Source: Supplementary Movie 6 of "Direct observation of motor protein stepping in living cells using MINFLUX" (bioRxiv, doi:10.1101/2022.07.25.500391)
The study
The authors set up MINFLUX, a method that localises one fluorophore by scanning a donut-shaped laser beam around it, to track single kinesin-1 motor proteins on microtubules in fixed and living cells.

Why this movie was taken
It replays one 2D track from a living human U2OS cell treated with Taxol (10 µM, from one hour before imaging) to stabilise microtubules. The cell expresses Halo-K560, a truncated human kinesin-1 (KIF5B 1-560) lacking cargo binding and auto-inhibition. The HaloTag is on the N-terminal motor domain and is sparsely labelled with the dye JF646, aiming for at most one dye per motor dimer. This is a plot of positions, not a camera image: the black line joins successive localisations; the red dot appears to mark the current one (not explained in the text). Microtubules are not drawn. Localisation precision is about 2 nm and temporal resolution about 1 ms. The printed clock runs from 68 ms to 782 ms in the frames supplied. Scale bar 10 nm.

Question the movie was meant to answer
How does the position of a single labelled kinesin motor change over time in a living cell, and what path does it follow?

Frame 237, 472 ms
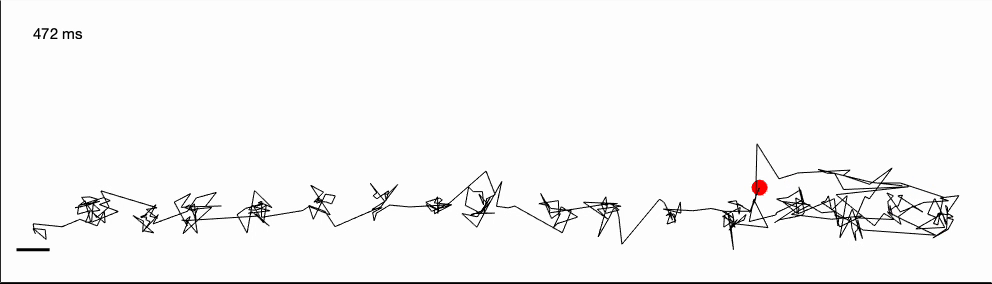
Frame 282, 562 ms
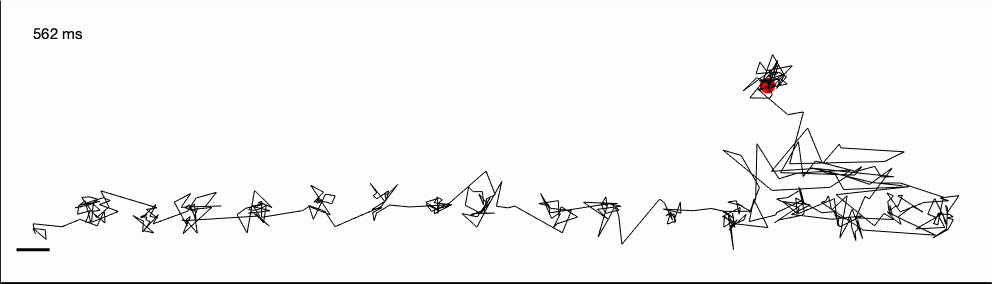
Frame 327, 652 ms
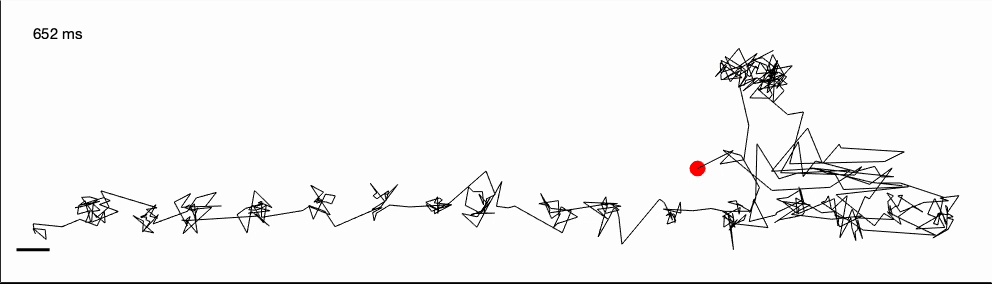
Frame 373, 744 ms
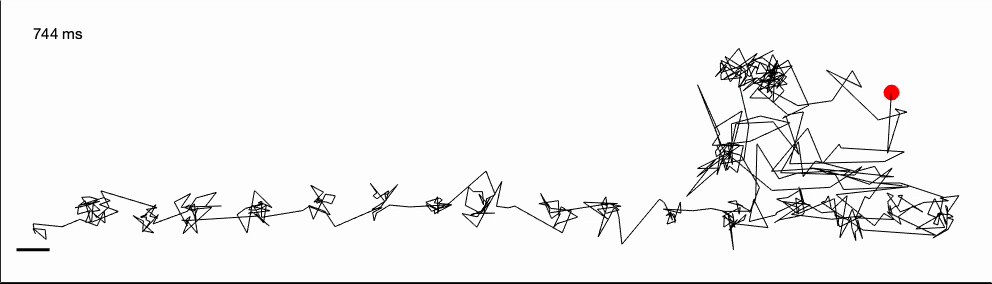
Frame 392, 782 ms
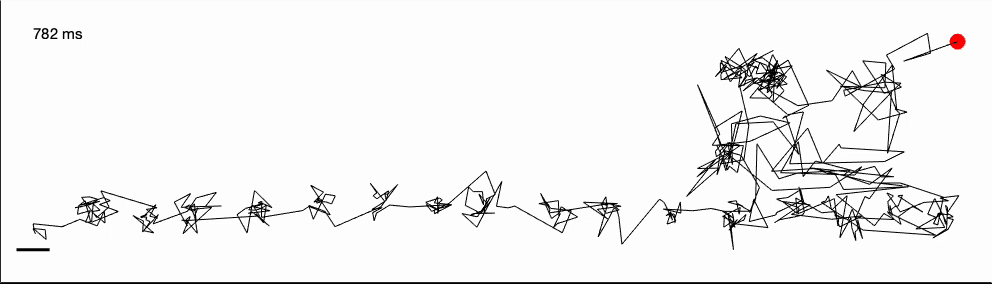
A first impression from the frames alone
Off-axis holds sit at two sideways offsets, about 17-18 and 38-40 nm, the first near half the second: possibly a motor moving around one microtubule. Seen: after regular walking fails, the head is held about 40 nm off the old line (about 512-644 ms), then about 17-18 nm off (about 659-698 ms), then about 38-40 nm off again (about 744-768 ms). A brief spike out of the middle hold, present by 680 ms, also reaches about 38 nm. Known: a microtubule is about 25 nm wide, and a motor head plus HaloTag holds the dye several nanometres outside the wall. Inference: 0, about 18 and about 40 nm are roughly what a 2D projection would give for a motor on one edge, on the top or bottom, and on the opposite edge of one microtubule. The notes favoured a neighbouring microtubule for the far hold. The near-midpoint hold and the return to the same far offset make circling of one microtubule a serious rival. The final points, about 50 nm off, would need detachment or another surface.

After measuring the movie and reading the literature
Kinesin leaves its track and sticks nearby
In one recorded track, a labelled kinesin head stopped its regular steps, slid back, stuck for about 0.13 s some 40 nm to the side and later sat about halfway back; whether it re-caught a neighbouring microtubule or another face of the same one cannot be told from this flat view.

The test that would decide this, z position or a resolved microtubule, cannot be run on a 2D plot, and everything rests on one track.

A labelled kinesin head walks about 275 nm in regular steps, then stops walking. What follows is well above the 3.4 nm lateral scatter of the walking line. First the head slides: between 450 and 506 ms it moves about 12 nm along the axis but only 6 nm across it per sample, which looks like weakly bound diffusion near the old track (inference). It then climbs sideways and sticks for about 130 ms at 41.9 nm (CI 41.0-43.2), almost as tightly as in walking dwells. It drops 22 nm within about 4 ms and settles around 19.1 nm (CI 17.1-21.3), creeping outwards. The claimed return to the same offset is weak: eleven loose points at 36.7 nm, about 5 nm lower and 36 nm further along. A mixture fit prefers two broad levels, but controls show it cannot rule out a separate middle level. So the far hold is firm, the middle hold moderate, the repeat not established.

Could this be one microtubule? The near-midpoint ratio, 0.45 (CI 0.41-0.51), fits. But 41.9 nm needs the dye 20.9 nm from the axis and the walking line almost exactly on one edge; offsets of 40 nm or more never occur in simulation for radius 20 nm or below. Against my reading, this track's step period is 17.9 nm instead of about 16.4; if that is a scale error, the hold is 38.4 nm and the radius 19.2 nm. The geometry is demanding, not impossible.

Behaviour disfavours walking round the wall: no forward steps in 130 ms against a 19.1 ms mean dwell, and no stop in the drop. A one-microtubule version must be detach-and-recatch, as proposed for jumps up to 26 nm in vitro (PMC11009101). Switching to a neighbour is equally established: 60-80 nm jumps in fixed neurites (PMC11136979). This track lies on a thick bundle. Two other live tracks show positions beyond about 50 nm by eye, but in the matched condition only one of three other tracks has a side cluster, at about 29 nm, which does not discriminate. Nor does walking resume, so the new surface is not shown to be a microtubule.

The paper draws this excursion in Fig 2G but plots only the regular run in Fig 2H. Verdict: one example of known detachment and re-binding, somewhat more likely within a bundle than round one microtubule; undecidable here.

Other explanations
1. One microtubule, detaching and re-catching round its wall (about 30%). For: middle hold at 0.45 of the far offset (CI 0.41-0.51); PMC11009101 proposes diffusion over the surface, sometimes to the opposite side, for up to 26 nm. Against: it needs a dye radius of 20.9 nm, or 19.2 nm after lattice rescaling, with the walking line almost exactly at one edge. Simulation, 13 protofilaments: no offset of 40 nm or more for radius <=20 nm; a random protofilament reaches it in 3% (radius 21) or 6% (radius 22) of cases, though some protofilament can reach it in 26% or 38% of orientations. The simulation was not repeated for the rescaled 38.4 nm. The true dye radius was not found in the literature. The end point still needs detachment or another surface.
2. Stepwise walking round one microtubule (<3%). Against: direct 22 nm drop, no forward progress in the far hold.
3. Tracker passing to a second fluorophore, or biased localisation (about 8%). For: several large jumps follow frozen frames; no brightness is shown, so the direct test cannot be run. Against: continuous path through 450-512 ms; centre-frequency criterion against multiple emitters.
4. Movement of the microtubule itself (a few per cent). It might stretch the 17.9 nm period, but a 22 nm jump in a few ms is too abrupt.
5. Pure noise: rejected for the far hold (42 nm against 3-4 nm scatter).

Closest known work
Nearest: PMC11009101 (opened passages), MINSTED kinesin-1 in vitro: off-axis shifts up to 26 nm, read as detaching, diffusing on the surface and re-engaging, sometimes on the opposite side. Same proposed mechanism; there walking resumes, the offset is smaller, and it is not in a cell.
PMC11136979 (opened passages): MINFLUX kinesin in fixed neurites, shifts of ~60 to 80 nm assigned to microtubule switching because they exceed ~25 nm, one in under 5 ms. Same kind of rapid jump; cells are fixed and walking resumes.
PMC7732724 (opened passages): weakly bound kinesin slips back and re-engages, under load in a trap; no sideways data.
PMC6783262 (opened passages): single kinesins stall or detach at obstacles and occasionally re-attach to nearby protofilaments.
PMC12863304 (opened passages): paclitaxel increases microtubule bundle diameter; no usable spacing.
PMC6510761 (opened passages): no usable motor height.
Left as new: one live-cell example with a long non-walking far hold and a near-midpoint stop, n=1.

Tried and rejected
- Three discrete offsets by mixture model: two broad levels preferred; recovers a clean three-level control (98/100) but not blended levels (picks two in 100/100), so not decisive.
- Recurrence of the same far offset: not established as a compact hold.
- Stepping round the wall: rejected by the direct 22 nm drop.
- Tracking check: movie 2 gives about 24 and 12 nm, agreeing with 25 and 12 nm printed in Fig 1G.
- Usable bundle spacing or motor height from the literature: not found.
- Not done: movie 3 analysis; movie 7 cross-section; side clusters in figures are by-eye estimates against the bars.

